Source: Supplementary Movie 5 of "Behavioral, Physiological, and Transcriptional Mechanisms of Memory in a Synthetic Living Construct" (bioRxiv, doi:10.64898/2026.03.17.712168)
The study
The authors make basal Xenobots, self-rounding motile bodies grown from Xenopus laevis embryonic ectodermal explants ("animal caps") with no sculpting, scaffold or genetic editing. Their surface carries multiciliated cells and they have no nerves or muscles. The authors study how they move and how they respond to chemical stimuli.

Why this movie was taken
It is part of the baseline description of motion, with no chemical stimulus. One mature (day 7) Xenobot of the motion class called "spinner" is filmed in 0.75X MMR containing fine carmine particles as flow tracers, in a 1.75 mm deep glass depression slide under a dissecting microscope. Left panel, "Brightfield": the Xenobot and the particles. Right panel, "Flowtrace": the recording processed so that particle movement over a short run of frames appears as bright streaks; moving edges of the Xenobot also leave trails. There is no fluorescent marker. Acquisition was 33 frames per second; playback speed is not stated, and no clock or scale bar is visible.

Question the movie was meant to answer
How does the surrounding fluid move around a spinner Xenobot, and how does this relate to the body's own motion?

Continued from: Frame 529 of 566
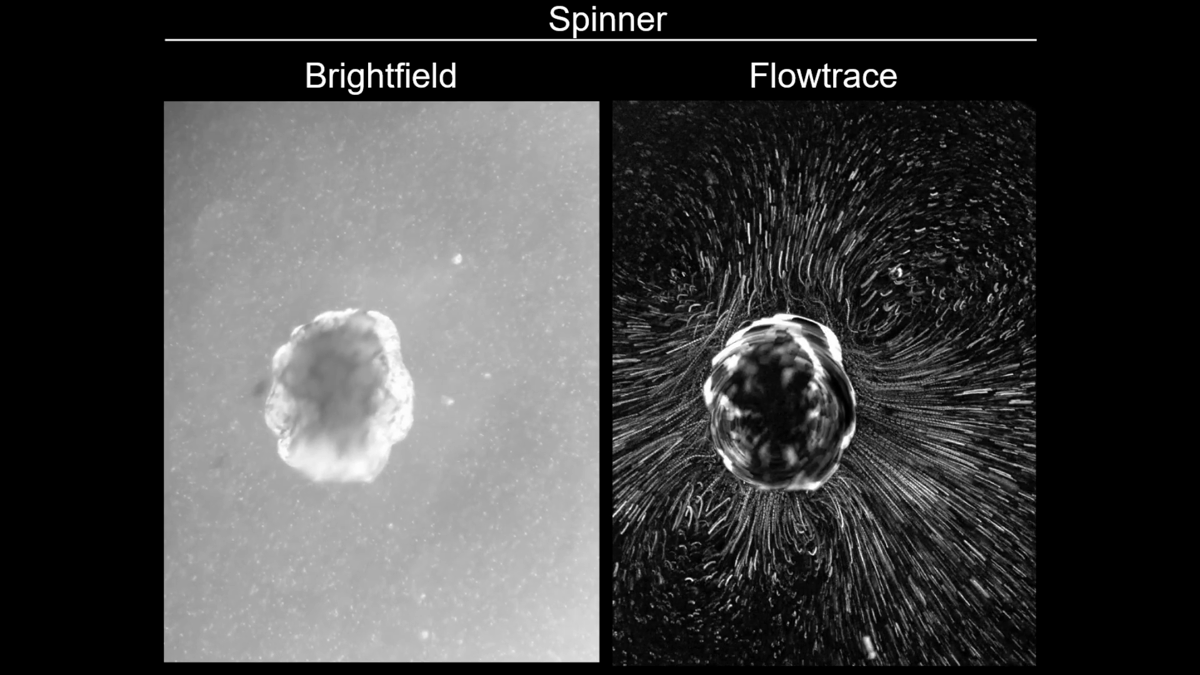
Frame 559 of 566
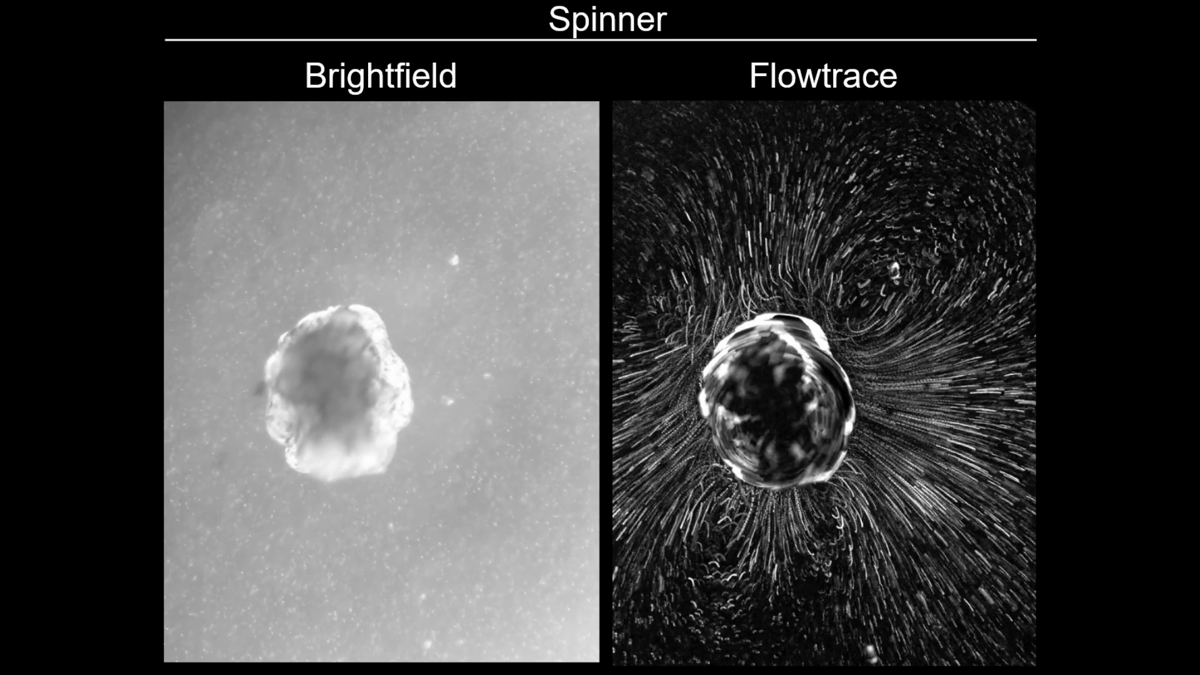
Ciliary torque has now turned the body well past half a revolution, to about 214 degrees, with another 11 degrees or so at a similar pace and no reshaping. The narrow stream and its flanking eddies have kept station with the tissue, now past the side opposite where they began. The slow shift away from the lower-right outflow continues, so a small residual thrust is plausible, though rotation about an off-centre point could look the same.

Inflow at the clump is fading as the next sector boundary arrives: it still edges inward in brightfield, at little more than half its previous pace, but its trace is compact amid a whorl of curls. A second reversal has not appeared.

Close to the tissue, the lower eddies have just reached roughly the second particle's bearing. That particle still moves outward on a shortening track, so its reversal remains untested as the movie nears its end. Overall, pumping domains fixed in the epithelium probably drive mainly inward and outward currents, which the spin carries around through the fluid.

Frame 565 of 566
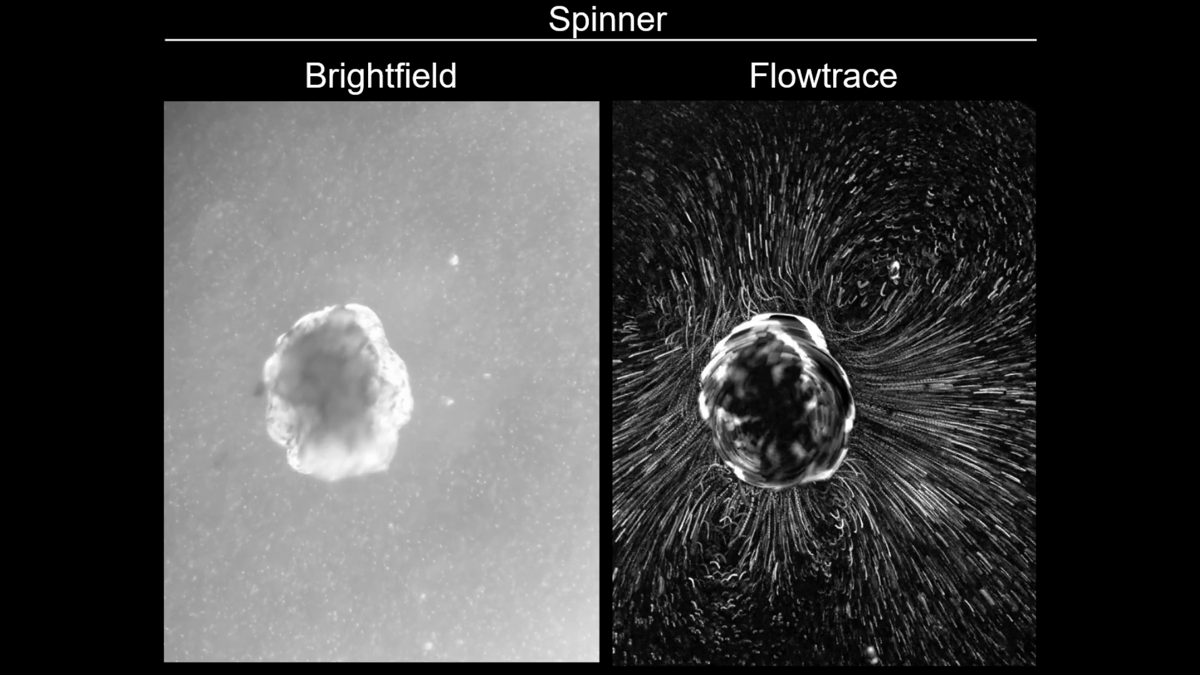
The body turns only about 2 degrees further in brightfield, in line with its steady pace, and keeps its shape, so ciliary torque continues to the end. The flow trace also keeps changing, with particles still moving along their tracks, but this interval is too short for the pumping sectors to shift visibly.

Two tests therefore stay open: the clump has not begun a second outward trip, and the expelled particle has not reversed. What the movie does support is one full reversal of the clump, from outflow to inflow, together with a flow pattern that followed the tissue through about 0.6 of a turn. The simplest account remains regional pumping fixed in the epithelium, giving a sustained torque with largely cancelling thrusts. The cilia themselves are not resolved, so how multiciliated cells are distributed or oriented to do this remains a guess.

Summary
Multiciliated cells, too small to resolve here, drive this nerveless, muscleless body; surface cilia are the likely motor. Day 7 basal Xenobots have been described elsewhere as characteristically rotating (PMC12015265). Real time is uncertain because playback speed is not stated, so I cite frames. From about frame 12, where brightfield starts to move, to frame 565 the tissue turned anticlockwise by about 216 degrees, 0.6 of a revolution, at a nearly constant 11 to 12 degrees per 30 frames, without contraction or reshaping. Its centre crept along a shallow arc, ending about a fifth of a body width away.

The cilia pumped mainly inward and outward currents, arranged as two opposed outflow flanks alternating with two inflow ends. A particle clump was drawn in (frames 1–99), expelled along the weaker outflow flank (from about 101), slowed gradually, turned around between about 361 and 389 as the next sector reached it, and was drawn slowly back (to 559). A second particle left the stronger flank, foreshadowed in the trace, which runs ahead, and visible in brightfield from about frame 380. Eddies between these streams turned with the tissue throughout, so the pumping pattern is probably fixed in the epithelium.

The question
The movie answers the question well for the imaged plane. Fluid does not circle with the body: mean swirl near the tissue is only about a tenth of the speed of the tissue edge. Fine particles instead move roughly radially. One flank expels fluid about twice as fast as the other, and fluid returns through a broad and a narrow inflow sector. This pattern turns with the tissue to within a few degrees over the whole movie (compare frames 1, 159, 303, 443 and 559). The clump's reversal independently shows outflow giving way to inflow at one place. The authors' velocity map of a spinner with the same arrangement (Supplementary Movie 6) also shows two unequal opposed jets, the stronger near 0.1 mm/s. In-plane outflow exceeds inflow, so fluid must also enter from above or below, unseen here. Opposed pumping plus torque probably explains spinning with little travel, but how cilia generate that torque is unresolved, and this is one body.

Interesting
1. The body's creep changes direction as the body turns, moving right, then up, then left, and for most of the movie keeps a nearly constant direction relative to the tissue, roughly away from the stronger outflow. A small residual thrust fixed in the tissue, or rotation about an off-centre pivot, would produce this. Confidence is high for the path and low for its cause. Tracking many turns, with free and lightly confined bodies, would help separate these.

2. The pumping sectors are unequal: one inflow spans about 45 degrees and the other about 90, and the outflow flanks differ about twofold in speed. Multiciliated cells may differ in density or beat orientation between regions; in mouse brain ventricles, domains of multiciliated cells with different beat orientations are thought to underlie local flows in different directions (PMC11870595). Confidence is high for the asymmetry and low for the cause. Particle velocimetry followed by acetylated tubulin staining and basal-body orientation mapping of the same body would test this.

3. Spin exposed one clump to outflow and then inflow, which could increase mixing and repeated sampling of nearby fluid. Confidence is high for this single reversal and low for any function. Dye mixing and particle capture could be compared between spinning and tethered bodies whose cilia still beat.

